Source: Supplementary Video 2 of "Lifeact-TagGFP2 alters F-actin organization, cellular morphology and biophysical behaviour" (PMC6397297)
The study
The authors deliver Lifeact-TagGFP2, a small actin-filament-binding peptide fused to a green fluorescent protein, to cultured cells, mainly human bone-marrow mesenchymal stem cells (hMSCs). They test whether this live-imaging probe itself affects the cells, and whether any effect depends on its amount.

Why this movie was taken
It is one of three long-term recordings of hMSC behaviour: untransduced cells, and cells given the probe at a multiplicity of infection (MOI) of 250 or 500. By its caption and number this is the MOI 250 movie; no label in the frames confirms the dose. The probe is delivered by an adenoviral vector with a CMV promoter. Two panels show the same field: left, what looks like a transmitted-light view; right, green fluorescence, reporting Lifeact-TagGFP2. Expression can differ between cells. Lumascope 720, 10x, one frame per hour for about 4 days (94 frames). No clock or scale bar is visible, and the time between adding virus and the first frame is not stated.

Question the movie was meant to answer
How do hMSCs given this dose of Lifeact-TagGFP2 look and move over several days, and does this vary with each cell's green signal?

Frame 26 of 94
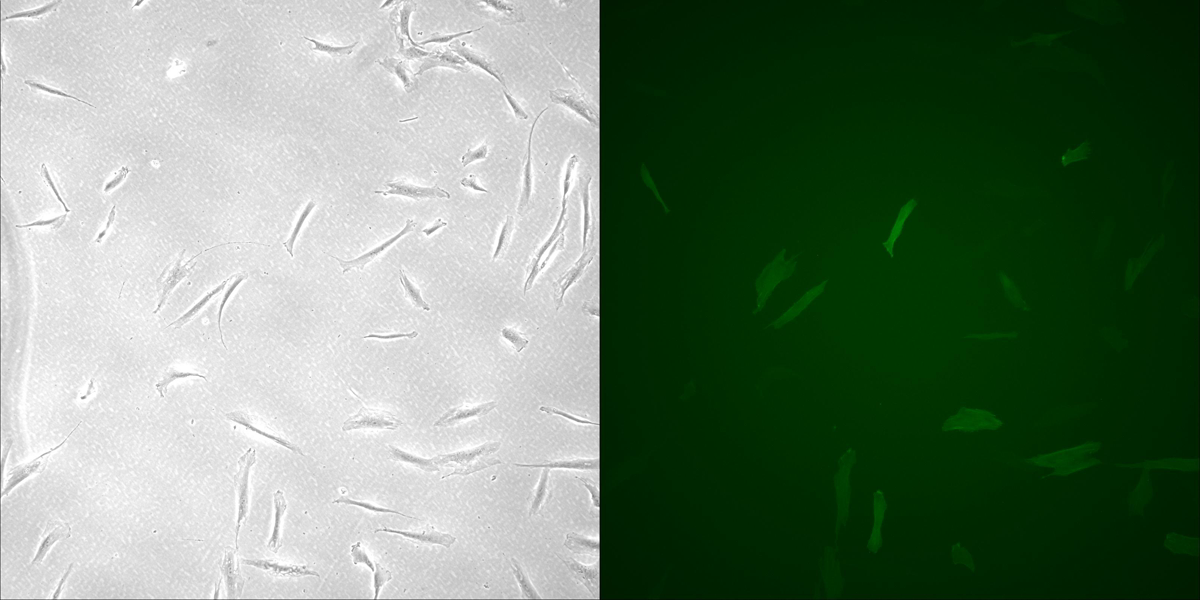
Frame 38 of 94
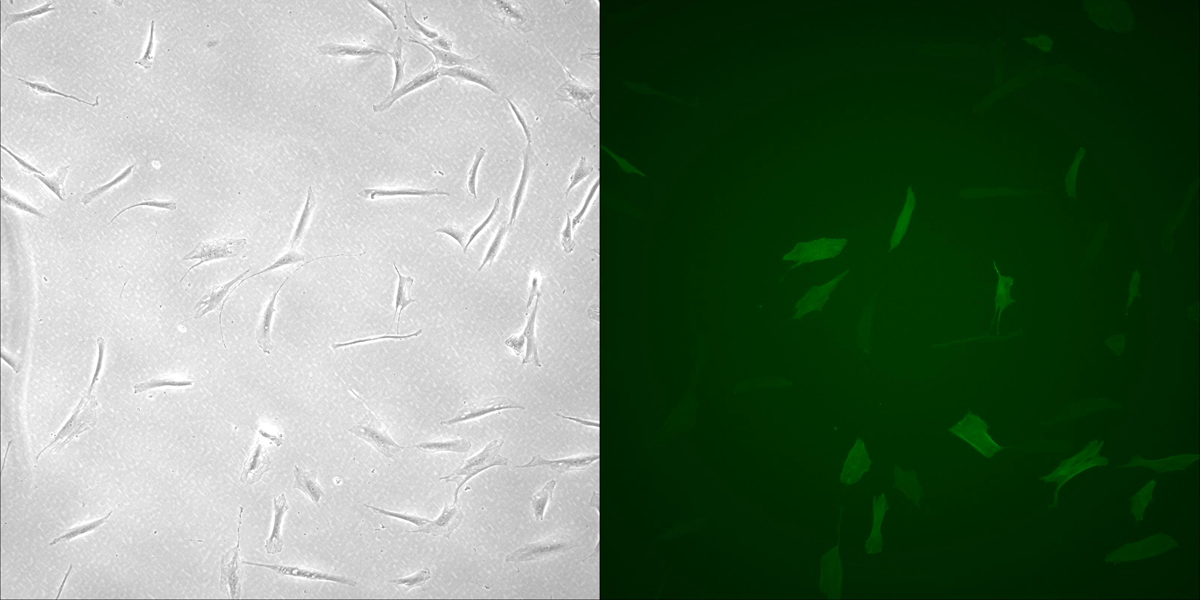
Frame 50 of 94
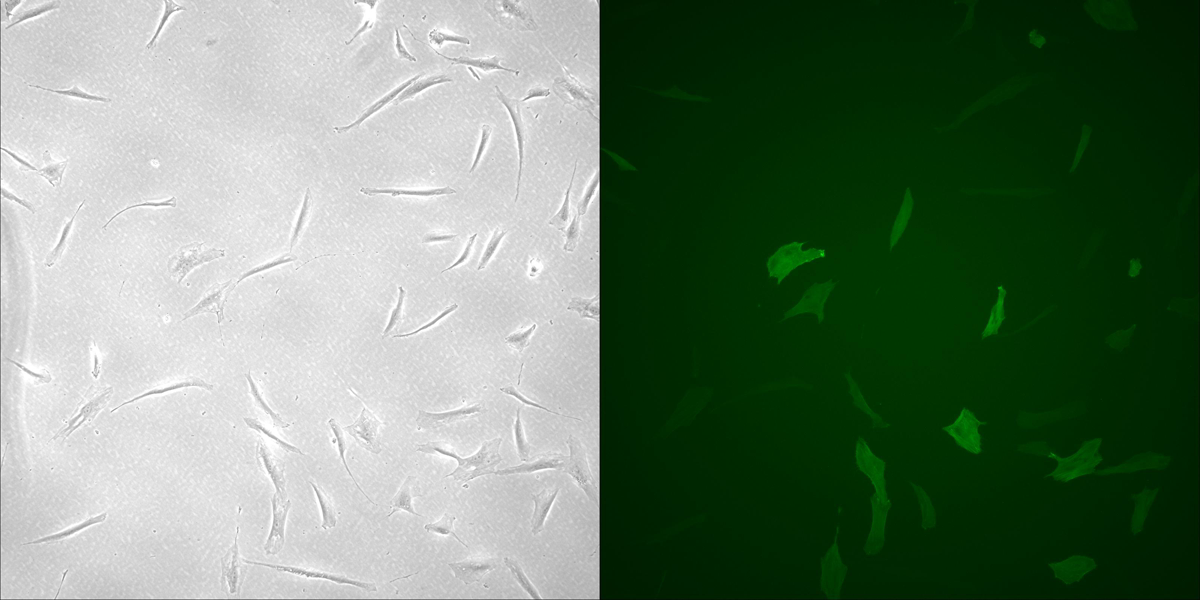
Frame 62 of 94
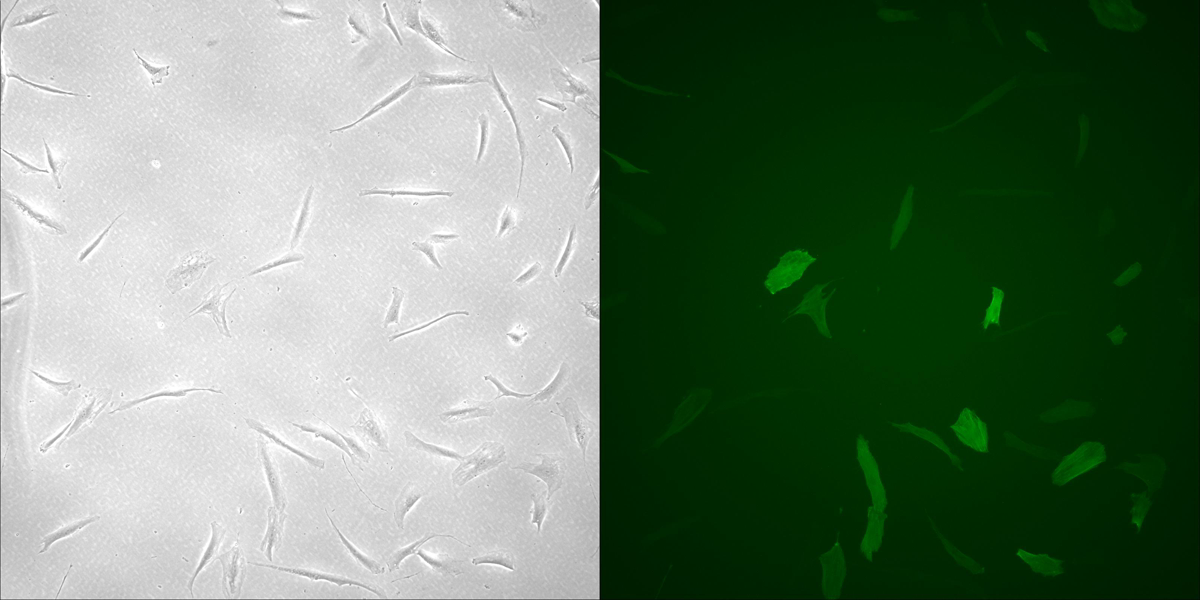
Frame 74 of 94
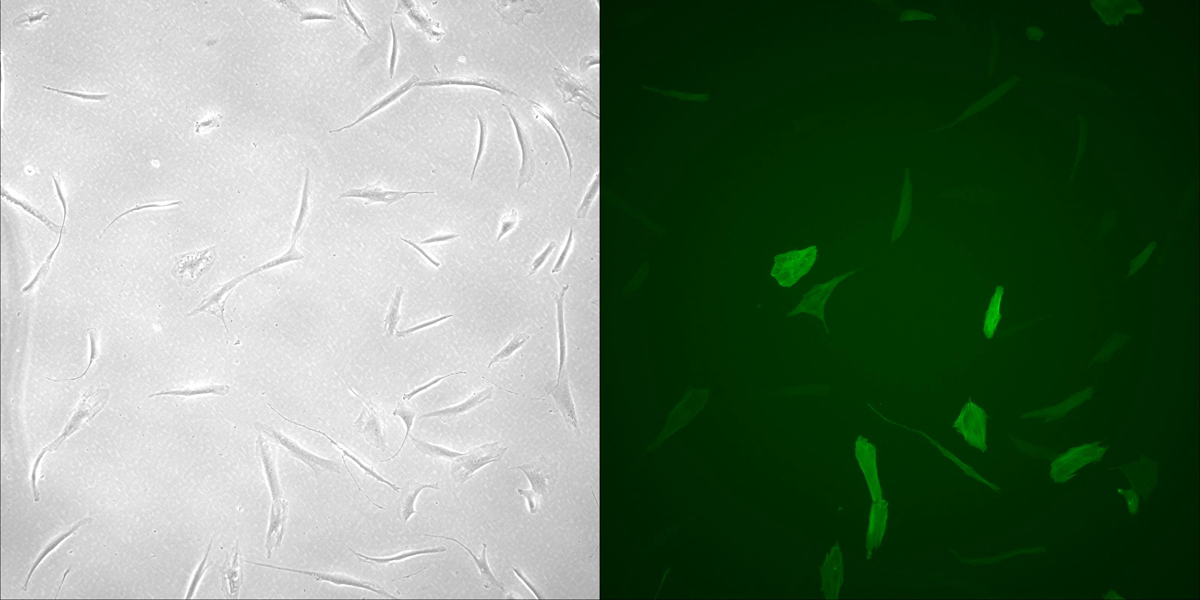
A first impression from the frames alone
Probe ranking crosses over: an early-bright cell fades while an initially dim one becomes one of the two brightest. At frame 26 the central spindle is among the most strongly labelled hMSCs and the cell right of centre is weak. By frames 74-94 the order is reversed. The field is therefore not a fixed dose series, because cells differ in expression kinetics as well as amount. Both cells lie well inside the same illuminated area and no division of the fading cell was seen, so neither simple bleaching nor dilution by mitosis explains the divergence well. Possible causes are silencing of the CMV promoter or loss of vector genomes in one cell and late activation in the other. A single-time intensity sort would misrank cumulative exposure, which could weaken any dose-behaviour correlation.

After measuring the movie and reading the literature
Two cells swap probe brightness over three days
In one field, one stem cell lost about 40% of its actin-probe signal and then partly recovered while a neighbour gained about thirteen-fold, so the two swapped order, though most other cells kept theirs.

Two stem cells in one field, given the same probe, do change places. At frame 26 the central spindle carries almost four times the green signal of the cell to its right; by frame 94 the right cell carries more than four times the spindle's. The spindle falls from 24.3k to about 14k by frame 70, and the right cell climbs from 6.4k to 84.8k. The curves cross near frame 40, when the right cell touches a dim neighbour, so the exact moment is uncertain.

Uneven light, drift and thresholding do not explain it: illumination is equal at the two sites, background is steady, and four thresholds and a mask-free aperture agree. No division was seen in sampled frames.

The first reader missed that the spindle brightens again after frame 71, by about 28-30%. Bleaching, dilution, permanent silencing or loss of all vector genomes would not predict that. But the cell also lengthens as it recovers (r=0.80), and its lower third recovers least, so a shape effect is not fully excluded. Its timing is not shared by the field. Whether synthesis or degradation changed is untested; with one colour and no genome or transcript count it cannot be tested here.

How general is it? Rank crossing is seen in both transduced movies, in 21 of 78 and 9 of 66 cell pairs, approximate because some masks merge. Fade-and-recover is clean in 1 of 13 tracks here and secure in 0 of 12 at MOI 500, where two are ambiguous. Two other main-movie cells fade and do not recover.

The proposed consequence is weaker than claimed. Early snapshots rank cells imperfectly against cumulative signal (0.74, 0.88), but from frame 44 agreement is 0.94 or better, partly by construction, and late ranks hold over 18 frames at 0.96-0.99. No signal measure predicted motility better than another, and none was significant. The paper's migration plot comes from other, 18 h recordings at day 5 and MOI 1000, where such reordering should be small if those cells behave alike (inference).

A caution: all three recordings jump between frames 25 and 26 and green doubles in both transduced movies, probably an unrecorded pause.

The paper reports heterogeneity and a population peak at day 5, not single-cell trajectories. Variable single-cell production after gene delivery is known, as is reversible promoter activity. The swap is real but ordinary; the recovery is of modest interest and rests on one cell.

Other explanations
Uneven light or lamp drift: against, matched flat field, steady background, slopes not shared; <2%.
Bleaching alone: for, could add to the fade; against, one-way loss cannot give the rise after f71, and neighbours rise; <5% as sole cause.
Dilution by division: none in sampled bright-field frames, and total signal falls gradually; <3%.
Focus, thickness or cell-shape change: for, the spindle lengthens as it recovers (r=0.80); against, area, width and sharpness steady, and the fall from f42 to f62 occurs at almost constant length (66-68 px); about 10% as the cause of the recovery, less for the fade.
Permanent CMV silencing or total genome loss in the spindle: against, recovery; about 5%. Still open for the two cells that fade and do not recover.
Light or overlap from the touching neighbour: for, contact at the spindle's lower end; against, the top third recovers most; <4%.
Wrong identity or merged mask in the named pair: hourly views follow both cells through contact; <3%. It does affect other tracks.
Change in probe degradation: fits as well as change in synthesis; not separable here and included within the 75% reading's uncertainty.

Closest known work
Nearest: PMC5775383 (opened, passages): GFP followed for up to about 62 h in individual transiently transfected CHO cells, with a high-producing subgroup. Same: single-cell time course of a non-integrated transgene with different production rates. Differs: plasmid, suspension cells, no rank crossing or recovery in passages read.
PMC6288153 (opened, passages): single-cell GFP traces after mRNA delivery with marked variability; no promoter involved.
PMC6397297, the source (opened): same cells and probe; heterogeneity and population time course, not trajectories.
PMC2607019 (opened, passages): bright/off switching at an integrated HIV promoter with Tat feedback; different mechanism.
PMC4547851 (opened, passages): on/off promoter cycling in single mammalian cells; much faster, integrated.
PMC3412834, PMC4769141 (opened, passages): adenoviral GFP in MSCs; LifeAct-GFP in hMSCs; no single-cell expression time course in passages read.
Left as new: one hMSC whose adenoviral Lifeact signal fades and partly recovers. I found no such trace in 10 searches, but the search covers only titles and abstracts.

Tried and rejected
Search for more fade-and-recover cells. A bare criterion (at least 15% drop, then 15% rise) flags 4 of 13 main and 3 of 12 MOI 500 tracks, but most fail inspection: main 8, 13 and 15 have mask area jumps (15 also wanders at the frame edge); MOI 500 track 7 has area jumps of merging and splitting. MOI 500 track 10 (28% mask dip) dips as it moves beside a saturated cell whose halo alters local background, and its aperture is contaminated; not counted. MOI 500 track 2 splits at f39-43; outside those frames it still falls about 17% and recovers, with the aperture agreeing (57k, 46k, 62k), but the mask may hold two cells; ambiguous. Track 5's dip is about 10% and its path is doubtful. My earlier statement that two MOI 500 cells repeat the dip is therefore withdrawn, as is the statement that all thirds of the spindle recover alike.
Main tracks 0, 4, 17 and 19 also show mask steps, so discordant-pair and rank figures are approximate. Cells were not traced across the f25-26 pause.

